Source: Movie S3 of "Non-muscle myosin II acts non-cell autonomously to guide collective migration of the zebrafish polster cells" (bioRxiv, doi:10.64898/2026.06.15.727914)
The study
The polster is a group of anterior axial mesendoderm cells that migrates collectively towards the animal pole during zebrafish gastrulation. The authors inhibit non-muscle myosin II (NMII) in different ways and examine cell movement.

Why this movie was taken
To restrict NMII inhibition to the polster, the endogenous polster of Tg(-1.8gsc:GFP) embryos was removed and replaced with about 70 to 100 polster cells expressing β-galactosidase (Control), dominant-negative MLCK or dominant-negative ROCK (kinase-dead versions of NMII activators). The three conditions are side by side, in dorsal view, from about 65% epiboly. Green: gsc:GFP, marking polster and also following axial mesoderm and some endoderm. Magenta: H2B-mCherry, nuclei of grafted cells. The white line marks the leading edge at time 0. Two-photon imaging, one time point every 2 min, over 40 min. A second part shows cell trajectories on black; their colour code is not stated. The animal pole appears to be up (not labelled). Scale bar 30 µm.

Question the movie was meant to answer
Does NMII activity within the polster itself matter for its migration, and how do individual cells move in each condition?

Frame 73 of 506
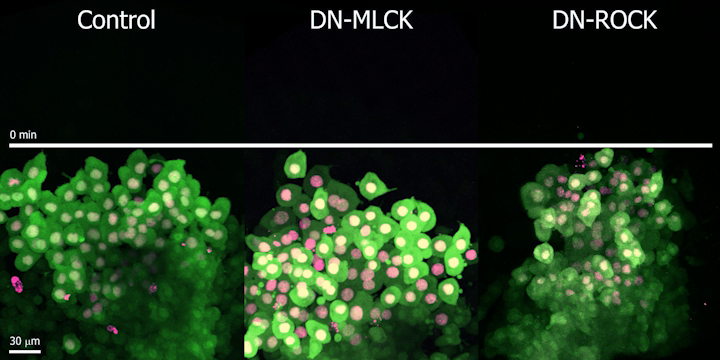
The polster is a cohesive group of mesendoderm cells that crawls toward the animal pole, with the axial mesoderm following behind. Other work shows that its cells pull themselves forward with actin-rich protrusions while cadherin contacts hold the group together, and that contact with the followers helps orient them. MLCK and ROCK promote NMII contractility by raising phosphorylation of its regulatory light chain, so the kinase-dead versions should lower contractility only in grafted cells. H2B-mCherry identifies those cells, while the GFP-positive tissue behind them without labelled nuclei is host, with its NMII untouched. Any change in advance should therefore originate in the polster itself.

At time 0 all three grafts sit at the front of the axial tissue and express gsc:GFP, consistent with retained polster identity. Control cells are packed together, and several front cells taper to points toward the animal pole. In DN-MLCK, two front cells stand partly apart, one extending a thin process sideways. Some cells there seem to hold two nuclei, which could reflect failed cytokinesis, a known effect of NMII loss, or simply overlapping cells in projection. A compact bar of chromatin suggests a cell in metaphase. The DN-ROCK graft is narrower, perhaps from grafting variation. Speed and persistence cannot yet be judged.

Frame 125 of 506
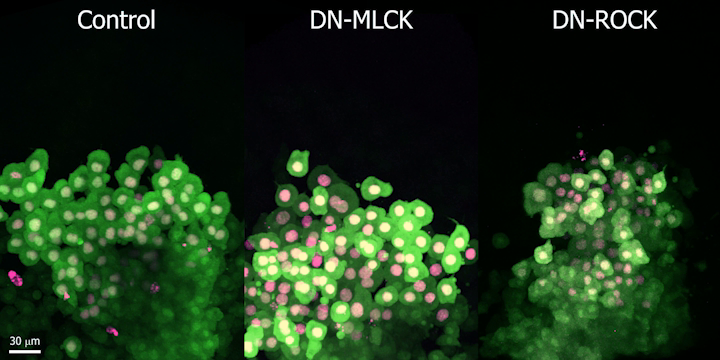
Protrusions are turning over faster than the tissue moves. Over this interval, probably only the first few minutes, most nuclei keep their neighbours, and all three fronts stay close to their starting positions. A few Control front cells have edged forward and become blunter, but the shift is too small to separate the conditions.

Grafted DN-MLCK and DN-ROCK cells can still remodel their surfaces. One partly detached DN-MLCK front cell has withdrawn its sideways process, while a cell at the graft's flank has drawn its tip into a longer, thin process. A flank cell in DN-ROCK has grown a tapered protrusion toward the animal pole. Actin polymerization probably drives these extensions, which need little NMII force. Small round blebs persist on DN-MLCK flank cells; since blebs usually require cortical contraction, some contractility may remain.

In DN-ROCK, a cluster of three nuclei resolves into one separate cell and an outline still holding two nuclei, so overlap explains part of the apparent multinucleation, but binucleation remains possible.

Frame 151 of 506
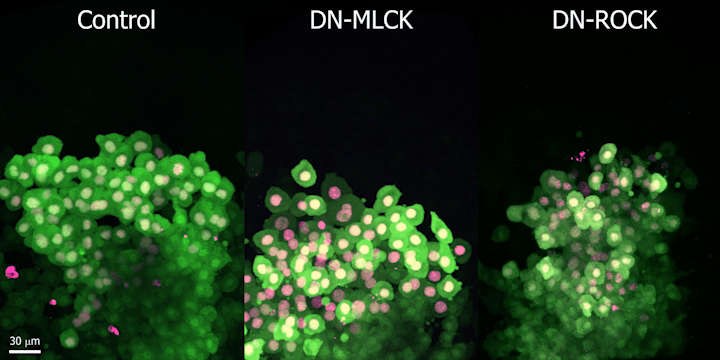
Control now separates from the other two conditions, suggesting that NMII activity within the polster supports its advance. The Control front has moved roughly 17 µm toward the animal pole in about 12 min while staying largely continuous, with front cells repeatedly extending and reshaping short protrusions. Nuclei behind the edge move up too, whereas the host followers shift only a few micrometres, so the graft translocates relative to its surroundings. Gaps open at its rear and one cell there is stretched lengthwise, perhaps because cells are pulled forward unevenly against their contacts. A left-flank cell already in metaphase at the start separates its chromosomes and splits into two daughters, and chromatin condenses in others; division does not stop the advance.

DN-MLCK cells still protrude, but their front loses about 10 µm. One semi-detached front cell extends a pointed process, loses it and slips back against the group; its isolated neighbour also falls back. Grafted cells further behind hardly shift on average and host followers edge a few micrometres forward, so whole-field drift alone is unlikely. In DN-ROCK, one front cell edges forward, but most of the graft slips about 5 µm away from the animal pole, the rear cluster furthest and obliquely. Host tissue alongside shifts similarly, so these cells may be carried. Poor coupling of protrusions to cell-body movement or poor orientation could explain both failures to advance.

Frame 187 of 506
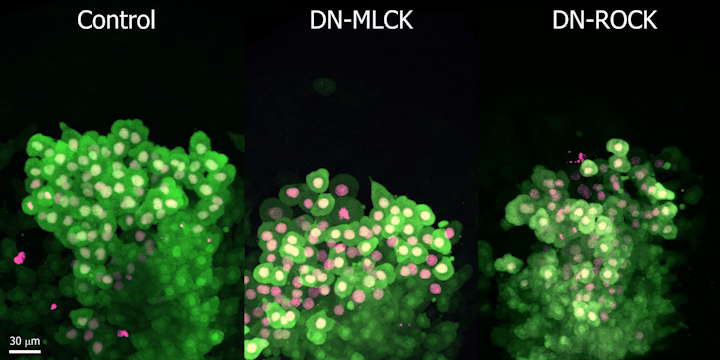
The Control polster keeps moving as a group and tightens as it goes: its front gains roughly another 12 µm toward the animal pole, its left flank draws toward the midline, and the rear gap closes. Cells are therefore restoring contacts rather than dispersing, perhaps through adhesion and tension between neighbours, though wider convergence movements may also carry the flank inward. Two more cells with condensed chromatin separate it into paired daughter nuclei without halting the advance.

DN-MLCK cells remain active but unproductive at the front, which slips back further; one front cell repeatedly sharpens and blunts its pointed process. The right flank and the host followers behind do move animalward, so the graft is compressed. A faint GFP cell without a labelled nucleus, probably host endoderm, travels tens of micrometres past the graft, so the local environment still permits migration. A large pale front cell with two touching nuclei condenses both into one irregular chromosome mass and holds it for at least 10 min. The two nuclei were therefore almost certainly in one cell, consistent with an earlier failed cytokinesis, as expected from weak NMII.

In DN-ROCK, a few front cells edge forward by about 5 µm while most grafted cells drift slightly rearward, and a flank cell points sideways before rounding, consistent with poorly oriented protrusion.

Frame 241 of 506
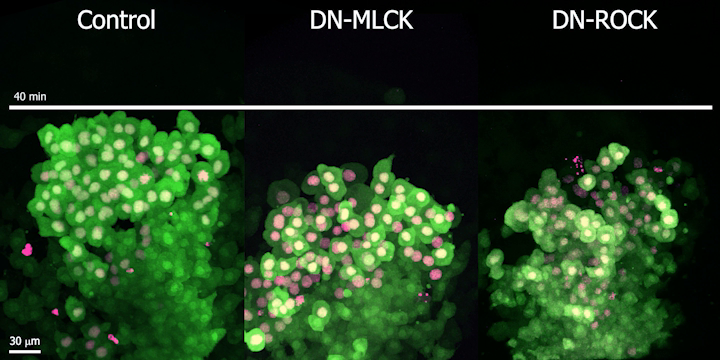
The Control polster completes its 40 min run as a moving, continuous sheet, gaining nearly another 10 µm toward the animal pole while its host followers gain only about 4 µm. Two more cells condense their chromosomes while the group advances, so entry into mitosis is compatible with collective migration.

DN-MLCK is slowed rather than immobile. Its front and right flank move forward late, with a pointed cell carrying its nucleus about 25 µm. The graft as a whole gains about 11 µm, but the host followers behind it advance about 15 µm, so much of this gain may be carriage or a push from behind; the pointed cell outruns them and is probably migrating actively. In the large pale front cell, the single chromosome mass splits into three unequal clumps instead of two, and no clear furrow follows. A multipolar division like this is expected when a cell inherits extra centrosomes after failed cytokinesis; in cultured human cells, ROCK inhibitors can produce that sequence [PMC10185344]. DN-ROCK makes no clear front advance, and its cells drift a few micrometres rearward.

DN-MLCK finishes about 45 µm and DN-ROCK about 30 µm behind Control, supporting a need for NMII activity within the polster. The unlabelled host cell ahead of DN-MLCK wanders sideways without moving animalward: it shows motility without direction, and argues against the whole field shifting. The frames hold still at 40 min, so cell paths remain to be judged.

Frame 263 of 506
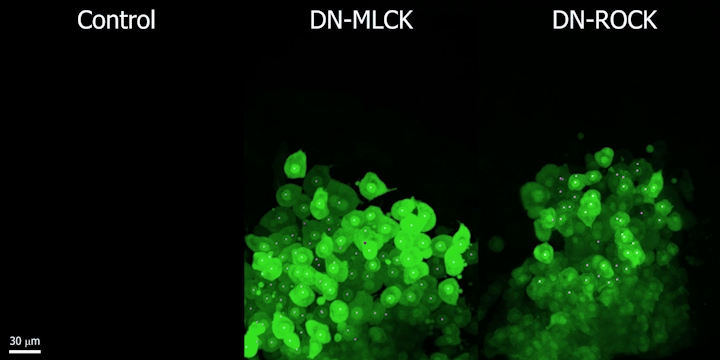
The system has not moved on here: the movie has almost certainly returned to the starting state so that individual cells can be followed. The two semi-detached DN-MLCK front cells are back, one with its sideways process, matching time 0. The empty Control panel is a display gap, not loss of cells, and the brighter DN-MLCK GFP probably reflects rendering, not increased gsc expression.

Small spots now sit on the grafted nuclei, including those behind the front, while host followers are largely unmarked. The coming tracks should therefore report cell-body movement, which protrusion changes alone cannot show.

Compared with the first part, the foremost DN-MLCK cells ended about 8 µm behind where the front began and the foremost DN-ROCK cells only about 4 µm ahead. That tempers the late DN-MLCK gain I described: cells behind moved up, but the original leaders fell back. Whether single cells are slow or poorly directed remains open.

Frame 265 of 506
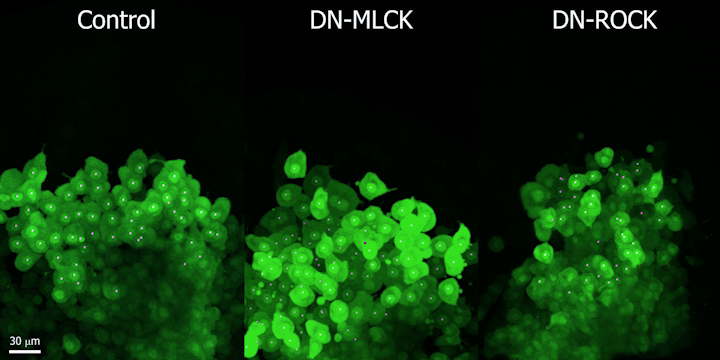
The cells have not moved. The Control panel now joins the other two at what looks like time 0, confirming that its absence was a display gap.

With all three starting states together, the foremost cells begin at nearly the same level, supporting the alignment I assumed for the final lags. However, the DN-MLCK leaders are partly detached and much of the packed graft starts further back, so part of its bulk's final lag was present from the start.

Marked Control nuclei span the front, interior and rear, and a few lie apart among host followers. Several front cells already taper toward the animal pole, while one bears a sideways process. Control cells are therefore not uniformly oriented at the start either. Tracking should show whether interior cells advance with the leaders, as expected if the whole group translocates, and whether NMII inhibition reduces speed, persistence or both.

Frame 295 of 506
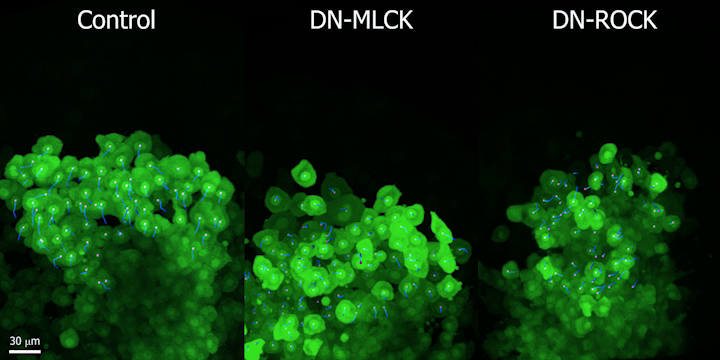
The Control polster translocates as a whole: interior and rear-edge cells move with the leaders. Most grafted nuclei trace paths of about 10–25 µm, running side by side toward the animal pole with modest tilts, so the leaders are not simply stretching away from a passive mass. A few marked cells among the host followers move only briefly or sideways, and the host tissue itself shifts only a few micrometres, which argues against field drift as the main cause. One tracked straggler becomes a pair of marked spots, but the second nucleus was already beside it at the start and no mitosis is seen, so a neighbour has only begun to be tracked.

DN-MLCK paths are mostly short and point in varied directions, averaging almost no net shift over these 12 min, so its cells lose both displacement and alignment. DN-ROCK cells do move, and several neighbours share an oblique path, but it points away from the animal pole, by about 6 µm on average. Host tissue alongside shifts rearward by a similar amount, so these cells may be carried rather than coordinating among themselves. Together the paths suggest that polster NMII supports both productive movement and common direction, though measuring speed and persistence separately needs the complete tracks.

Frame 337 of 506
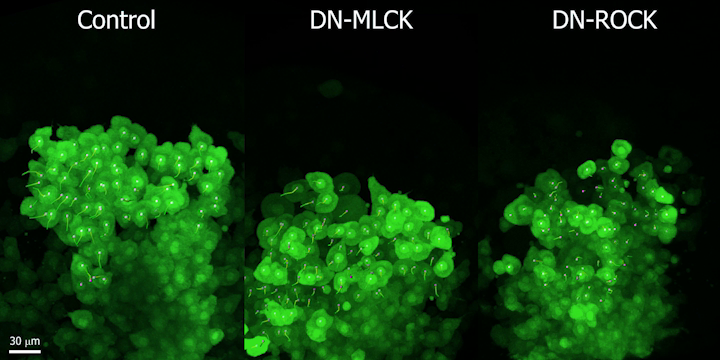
Control polster cells combine forward migration with inward movement. The front gains about 15 µm toward the animal pole, while the left flank moves nearly 20 µm toward the midline, its nuclei leaving obliquely aligned trails. Rear gaps close as neighbours pack together, and two trailing cells now move animalward. Convergence of the surrounding tissue may add to active migration and cohesion.

DN-MLCK cells show that reduced contractility does not abolish shared direction: by the end, many trails lengthen and align roughly animalward. However, one foremost cell falls back toward the group, and rear cells share the movement, so passive transport or drift may contribute. DN-ROCK trails stay short and mixed; a rounded front cell separates, with little net advance.

The trail hue seems to follow time, and the trails repeatedly shorten, so they probably show only recent movement. My earlier 10–25 µm values were therefore not complete paths, and persistence cannot yet be judged.

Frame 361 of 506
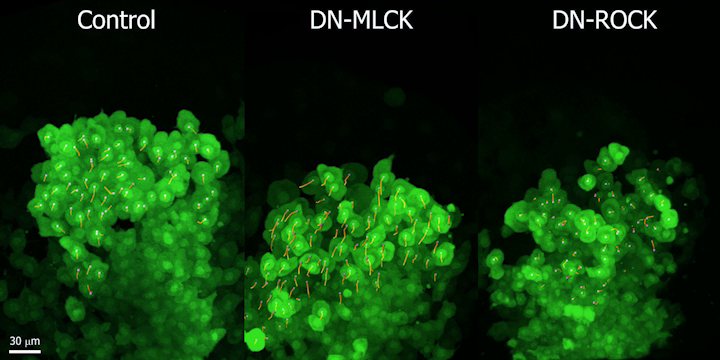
DN-MLCK cells now move together, so lowering contractility has not stopped them from moving in a shared direction. Nearly all their trails lengthen animalward and are at least as long as Control's over this window, about 9 µm on average against 8 µm, so the disorder I described at frame 295 held only for that earlier period. However, the host followers behind this graft advance about 13 µm in the same minutes, against about 3 µm behind Control. The shared direction could therefore come largely from carriage or a push by the followers. The pointed front cell carries its nucleus about 20 µm and outruns the followers, so some cells probably do migrate actively. The pale former leaders gain little ground, and the uneven advance argues against rigid field drift.

Control cells keep advancing cohesively: the front gains about 5 µm, a pointed flank cell catches up animalward and toward the midline, and trailing cells follow.

DN-ROCK cells make short, mixed movements with a net shift of about 3 µm away from the animal pole, and their foremost cells slip slightly back. The weaker DN-ROCK response could reflect stronger inhibition, ROCK's other targets or graft variation.

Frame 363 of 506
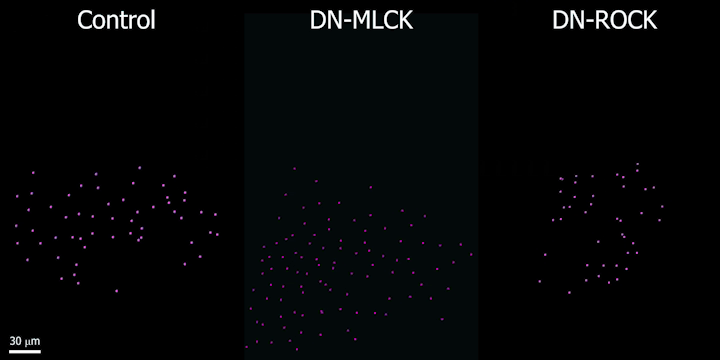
The cells have not moved. The display has gone back to what looks like time 0, now showing only tracked positions of grafted nuclei, so the loss of gsc:GFP is not loss of identity and the late appearance of DN-ROCK is not cell movement.

Without the tissue, the starting differences between grafts are clearer. The foremost tracked cells begin at nearly the same level in all three, but DN-MLCK has nearly twice as many as Control (about 97 against 56) and extends much further back, while DN-ROCK has fewest (about 42), in a narrow, loose group. Graft size and packing could therefore affect how cells contact and push one another, apart from NMII.

Compared with the late positions, Control's nuclear front had advanced about 40 µm. In DN-MLCK the front level had slipped back slightly, the middle of the graft had moved up by about 20 µm and the rearmost tracked cells by only about 10 µm, so followers closed up behind stalled leaders. Cells entering at the edge of the field may hide some rear movement. Full paths should distinguish these possibilities and show speed and persistence separately.

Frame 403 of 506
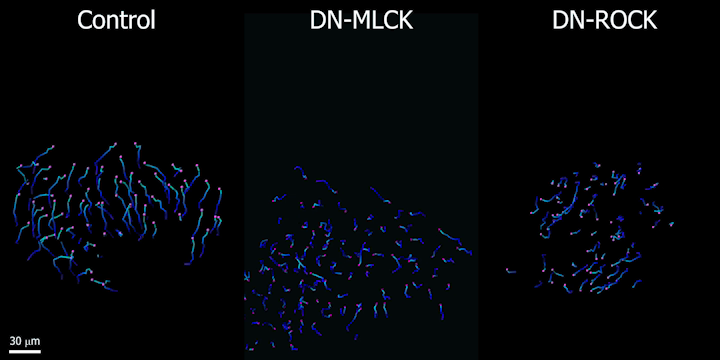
NMII in the polster appears to support both how far cells travel and how well they hold a direction. Unlike the earlier trails, these still reach back to their starting positions, so speed and persistence can start to be compared. Most Control nuclei, from front to rear, have made long paths of about 20–35 µm that run nearly parallel toward the animal pole, with flank cells bending inward; net shift is about four fifths of path length. A few trailing cells travel sideways.

DN-MLCK cells keep moving, but most leave short, bent paths of about 5–15 µm in varied directions, with net shift little more than half of path length. With both path length and straightness reduced, slow movement and frequent turning probably act together. The former leaders move backward, while a right-flank cell travels nearly 30 µm inward and animalward, so motility is not abolished.

DN-ROCK neighbours share oblique paths that run mostly rearward and sideways, above all in the rear cluster. The alignment is clear, but it does not prove that the cells coordinate: in the tissue view, host tissue around and behind them also shifts rearward during these minutes, so they may be carried.

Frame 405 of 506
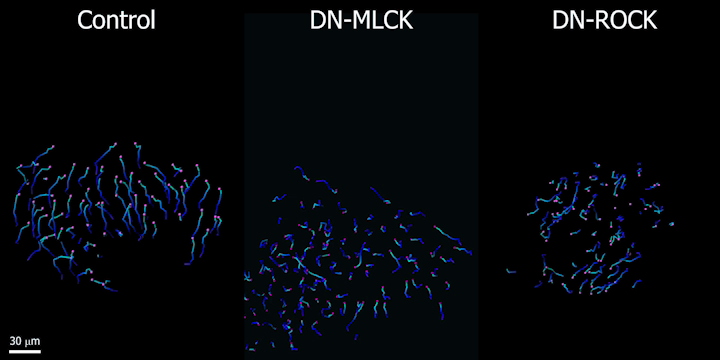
Only one time point, about 2 min, separates these frames. DN-ROCK neighbours share a direction pointing away from their goal: most cells in the rear cluster shift about another 2–3 µm obliquely away from the animal pole, extending paths of roughly 10–25 µm, and many front and flank cells also step rearward or sideways.

Such parallel paths could reflect contacts that still couple neighbours while their orientation is lost. Carriage is at least as likely, because in the tissue view host tissue around and behind the graft shifted rearward by a similar amount over the first 16 min, while small debris ahead of the graft kept its place. Short, mixed paths elsewhere in the graft also make uniform field drift an incomplete explanation. One isolated cell loses its position marker, which probably means its track ended, not that the cell was lost.

DN-MLCK cells each step about 2 µm with only a weak net shift toward the animal pole. The Control tracks do not advance between these frames, a matter of display timing, so their stillness says nothing about the cells. The contrast stands between long, aligned animalward paths and short, varied ones.

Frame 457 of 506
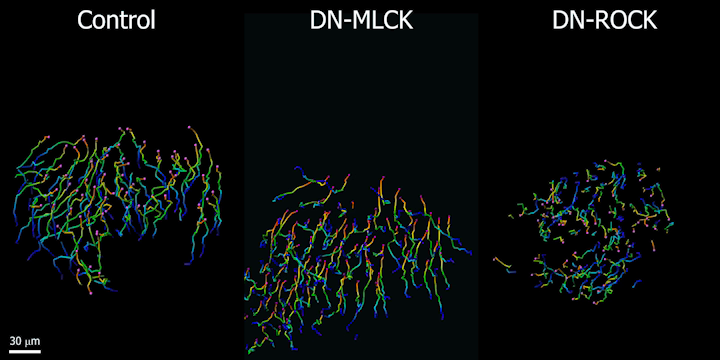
NMII-inhibited cells now differ mainly in when, and whether, they find a common direction. DN-MLCK paths record a switch: their early segments are short and bent, but the later ones lengthen side by side toward the animal pole, often by 15–30 µm and about as straight as Control's. My frame 403 account of slow, frequently turning cells therefore fits only the earlier period. Two front cells near the left flank make long oblique paths inward. In the tissue view of these minutes, though, host followers behind this graft advance about 25 µm, further than the grafted cells' average of about 17 µm, whereas Control cells gain about 20 µm against their followers' 9 µm. The late DN-MLCK alignment may therefore owe as much to being pushed or carried as to recovered guidance.

Control leaders gain about 15 µm more. Late paths zigzag more within the group, perhaps as neighbours rearrange, while some rear stragglers turn sideways or backward.

DN-ROCK cells keep moving, tangling short paths without advancing the front and shifting about 6 µm rearward on average. The rear cluster loses much of its alignment, then turns from rearward to sideways, much as the host tissue behind it slows, and one isolated cell moves outward. Motility persists there without a useful common direction.

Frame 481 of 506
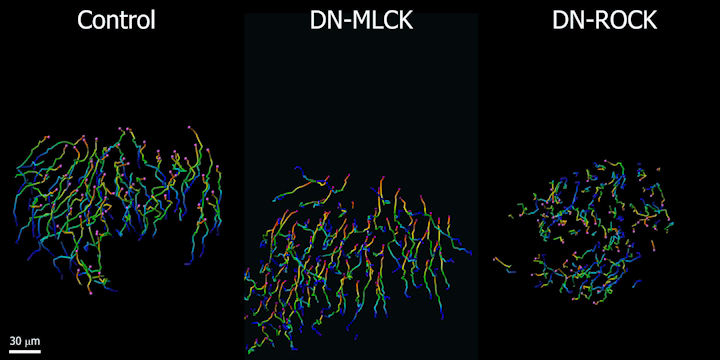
The cells do not move in this interval: every path and end position holds still, so the tracks are now complete at 40 min. NMII activity within the polster appears to support how far and how straight its cells travel. Many Control nuclei end about 40 µm animalward along mostly aligned paths, and interior cells share the advance, as expected for a group that translocates together. DN-MLCK cells finish with shorter net advances, averaging nearly 20 µm, their tangled early segments giving way to parallel late ones. Lowered contractility thus does not abolish motility; whether it merely delays coordinated migration is unclear, because the host followers in that embryo moved up behind the graft. DN-ROCK cells leave short, poorly aligned paths with no common front advance and an average shift of over 10 µm away from the animal pole.

Some paths, especially in DN-ROCK, carry only early time hues and no end marker, so they were probably lost before the end. Part of their shortness may therefore reflect interrupted tracking. With one graft per condition, differences in graft size and packing also remain possible contributors.

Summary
The polster is a migrating cell group whose members extend protrusions, presumably actin-driven, while keeping contact with neighbours. MLCK and ROCK promote NMII contractility, so their kinase-dead forms should lower it in the grafted cells alone. At 0 min, all three grafts express gsc:GFP and their foremost cells lie nearly level. By 40 min, Control cells have advanced about 40 µm as a continuous group, well ahead of their host followers, with interior cells following and flank cells moving inward; some complete division on the way.

DN-MLCK and DN-ROCK cells keep protruding, but their foremost edges end about 8 µm behind and 4 µm ahead of where they began. For roughly the first 15 min, DN-MLCK cells take short, varied paths with almost no net gain. They then align toward the animal pole, and followers close up behind former leaders that had slipped back. Their average net advance, nearly 20 µm, is about half of Control's, although a few travel as far as many Control cells. DN-ROCK cells move throughout but shift, on average, over 10 µm away from the animal pole.

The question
The movie answers partly. NMII activity within the polster does appear to matter: with host tissue unmodified, only the Control front clearly advances (frames 73 and 241; the line now sits at Control's new front). Measured from the track spots, cells move at about 1.7 µm/min in Control, 1.1 in DN-MLCK and 1.3 in DN-ROCK. Over the first 12 min, net shift is about 85% of path length in Control but only about 55–60% in the other two. Inhibition therefore lowers speed somewhat and directed movement much more, without abolishing motility. One graft per condition, unequal graft size and packing, interrupted tracks, moving host tissue and no readout of NMII activity limit the conclusion.

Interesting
1. DN-MLCK cells gain a common direction late (frames 403 to 481) and close up behind leaders that gain no ground. The alignment is clear, but host followers behind that graft advance about 38 µm in all, further than the grafted cells, whereas Control cells outrun their followers. Being pushed or carried is therefore a serious alternative to recovered guidance. Subtracting host motion cell by cell, and mosaic grafts matched for size with inhibited cells only at the front or rear, would help.

2. DN-ROCK cells shift away from the animal pole, most coherently in the rear cluster during the first 18 min. Nearby host tissue shifts similarly while debris ahead of the graft stays put, so field drift is unlikely, but I cannot tell whether the graft is carried or moves its neighbours. Imaging protrusions and host nuclei together, with and without reduced E-cadherin, could separate these.

3. A DN-MLCK front cell with two nuclei condenses them into one chromosome mass (by frame 187), then splits it into three clumps (before frame 241). I am fairly sure of this. It suggests an earlier failed cytokinesis, so NMII was probably low enough to disturb division; abnormal division might itself slow such cells. Counting binucleate cells, and comparing the migration of mono- and binucleate neighbours, would test this.

